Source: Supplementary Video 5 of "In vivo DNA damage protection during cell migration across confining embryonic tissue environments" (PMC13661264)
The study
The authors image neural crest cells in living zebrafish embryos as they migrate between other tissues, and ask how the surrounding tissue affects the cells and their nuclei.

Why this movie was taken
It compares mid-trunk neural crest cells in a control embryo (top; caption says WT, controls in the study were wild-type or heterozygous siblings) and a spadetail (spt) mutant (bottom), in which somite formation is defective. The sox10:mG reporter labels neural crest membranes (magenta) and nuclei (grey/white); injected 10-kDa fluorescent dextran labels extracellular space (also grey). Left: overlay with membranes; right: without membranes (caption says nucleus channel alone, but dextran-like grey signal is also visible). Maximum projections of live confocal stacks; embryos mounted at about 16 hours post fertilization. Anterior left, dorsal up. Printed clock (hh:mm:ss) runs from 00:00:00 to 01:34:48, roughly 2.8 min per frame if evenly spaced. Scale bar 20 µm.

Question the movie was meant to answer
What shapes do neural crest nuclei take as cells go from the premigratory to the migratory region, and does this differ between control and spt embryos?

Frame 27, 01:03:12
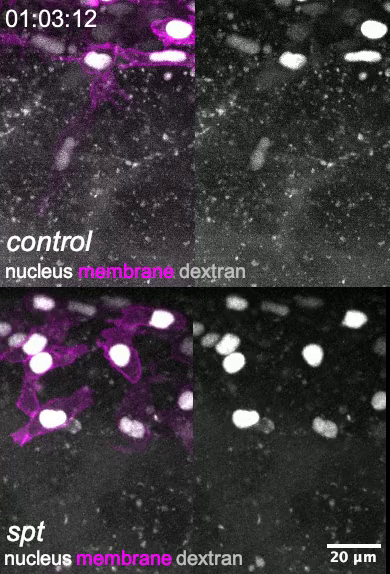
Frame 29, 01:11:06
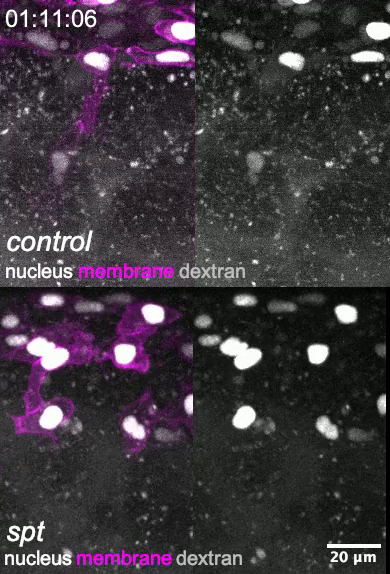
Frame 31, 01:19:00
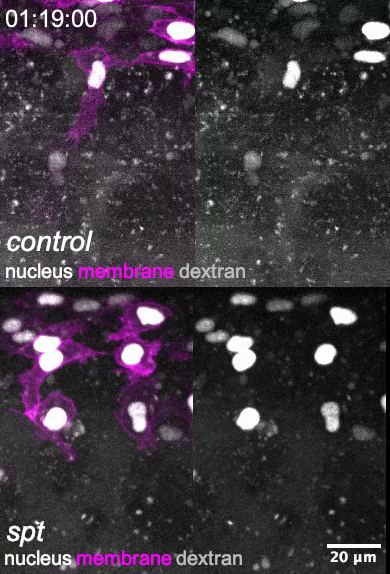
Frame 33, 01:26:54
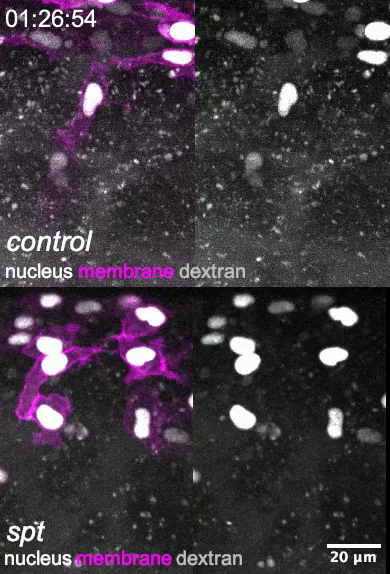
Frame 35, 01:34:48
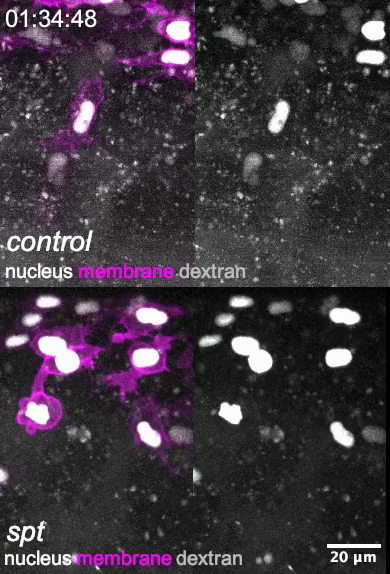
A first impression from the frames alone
A thin membrane bridge joins two mutant cells while the follower's nucleus lengthens along the same axis. From about 01:07 a fine anteroposterior process spans the gap between the anterior cell and the follower. It persists or re-forms up to about 01:31, and the continuous link is no longer clear at 01:34. The follower's nucleus is round at 01:19, then elongates anteroposteriorly and becomes bean-shaped at 01:23-01:27, parallel to the bridge. The notes attribute this stretch only to posterior extension of the cell. Pulling between connected crest cells is another possibility, and it would deform a nucleus without somite confinement. A loss of tissue barriers might favour such sideways links, but that is a guess.

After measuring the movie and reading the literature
Brief cell contact does not explain nuclear stretching
Two migrating cells in one mutant fish embryo touch through thin processes in two short episodes, but the nucleus thought to be pulled was just as stretched before any link was seen and was nearly round when the link was strongest, so the movie does not show that the link pulls on the nucleus.

The decisive tests are missing: nobody cut the link, and a projection cannot show whether two processes touch in depth. What follows rests on one pair of cells in one spt embryo, with one control pair for comparison.

Trunk neural crest cells normally squeeze between neural tube and somite, and the source paper holds that this deforms their nuclei; in spt, where the space is wider, mean nuclear shape is unchanged on entry. The first reader saw a membrane link between two spt cells and a nucleus lengthening along it, and asked whether cells pull one another's nuclei.

The link is real as an image feature, but it is two short touches (frames 28-29 and 32-33) with a near-break between. At frame 34 the strong connection runs to a third cell. Membrane signal brightens several-fold through the movie, so earlier faint links could be missed.

The lengthening is real too: aspect ratio 1.20 at frame 31, 1.64 at frame 33. But the same nucleus was as long, on the same axis, in all four unlinked frames 23-26, and in only two of four clearly linked frames. It was slightly dorsoventral at the strongest link. Shape does not follow the link at lags of 0-2 frames. Over four link episodes, elongation goes with the link in two (this cell's second touch; the control pair, rho 0.54) and not in two (its first touch; the third cell). Pulling is not supported, though the second touch and the control pair keep it possible, at about 15%.

Nor is the link special to the mutant: the control pair stays linked for 14 frames. One embryo of each kind allows no statement about frequency.

The follower reverses when it first touches: 3.3 um toward the neighbour, then 7.6 um away, measured against other nuclei. This resembles contact inhibition of locomotion, known in zebrafish and Xenopus crest. I tested the required change of protrusions and did not find it: the posterior side was already the larger before contact, and the anterior side did not collapse. Reversal followed one of three contact episodes. The cause of the reversal is therefore untested, and I put contact inhibition at about 30%.

The nearest paper opened is PMC4552721, on contact and separation of crest cells; what remains here is a timing record in one cell without a consistent relation. The source text does not discuss these contacts in the passages found, and its figure images could not be opened. This is an ordinary event and of low interest. Aligning many spt nuclear-shape tracks to contact time, in three dimensions, would settle it.

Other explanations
1. Pulling through the link elongates the nucleus: about 15%. Counted over four link episodes: nucleus elongated in step with the link in 2 of 4 (follower f32-33, AP/DV 0.99 to 1.5-1.6; control pair, rho 0.54, p 0.03, autocorrelated), not in 2 of 4 (follower f28-29; third cell f34, AR 1.21 at its strongest link and 1.98 at f35 when it is weak). Published tension across crest contacts makes it plausible. Also against: follower AR still 1.46 at f35; control nucleus AP/DV had relaxed from 3.6 to 2.2 before the link was lost at f34, with no sudden recoil.
2. Contact inhibition drives the reversal: about 30% (this concerns the movement and can coexist with the best explanation). For: timing, published behaviour. Against: 1 of 3 episodes, and no protrusion collapse or repolarisation measured.
3. Processes overlap at different depths and never touch: about 10%. Not testable in a projection.
4. Nuclear rotation or preparation for division: about 5%. Area is 318-394 px and no condensation is seen.
5. Lost tissue barriers create more sideways links in spt: unsupported; 1 control pair in the same movie is linked for longer (14 frames against 4). One embryo each, so no frequency claim.

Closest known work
Nearest: PMC4552721 (passages opened). Colliding crest cells, including zebrafish cranial crest in vivo, form protrusions away from the contact and then separate. Same: touch then separation. Differs: repolarisation was measured there and not found here; cranial, no spt, no nuclear shape in the passages read.
PMC5988567 (passages opened): tension across Xenopus crest contacts shown by laser ablation in culture. Same: the test proposed by the first reader. Differs: nuclear shape not addressed in passages read.
PMC4893160 (passages opened): zebrafish trunk crest followers need cell contact; it cites Jesuthasan 1996 (not opened) for protrusion collapse on trunk crest contact.
PMC4301650 (passages opened): dynamic filopodia in wild-type zebrafish trunk crest.
PMC3548841 (one passage opened): filopodia are typical of wild-type trunk streams.
PMC5536867 (abstract only) and PMC8730821 (abstract only; nuclei shaped by moving cell boundaries).
Search for crest cellular bridges found no direct match.
Left as new: only frame-by-frame timing of contact against nuclear shape in one spt cell, which shows no consistent relation.

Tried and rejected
Single persistent bridge: rejected, dip at f30-31. Shape following the link after 1-2 frames: no relation. Shape set by speed or travel direction: weak and contradicted at f28-31. Protrusion repolarisation after contact: not found. My earlier statements that new membrane appears on the follower's far side after contact, and that neighbouring nuclei stay put before contact, are withdrawn: the membrane was already there, and other nuclei shift by about 3 px per frame at f25-26. Discarded measurements: first control-link measure (wrong rows); lower-right and anterior-pair tracks in a check and follower f35 in a check (jumped objects); phase-correlation drift (unstable before f28); ventral-pair link in a check (its nucleus tracker disagrees with). By eye the anterior cell's ventral process stays against the lower-left cell for many frames, which also argues against contact generally causing separation, but this is not counted.

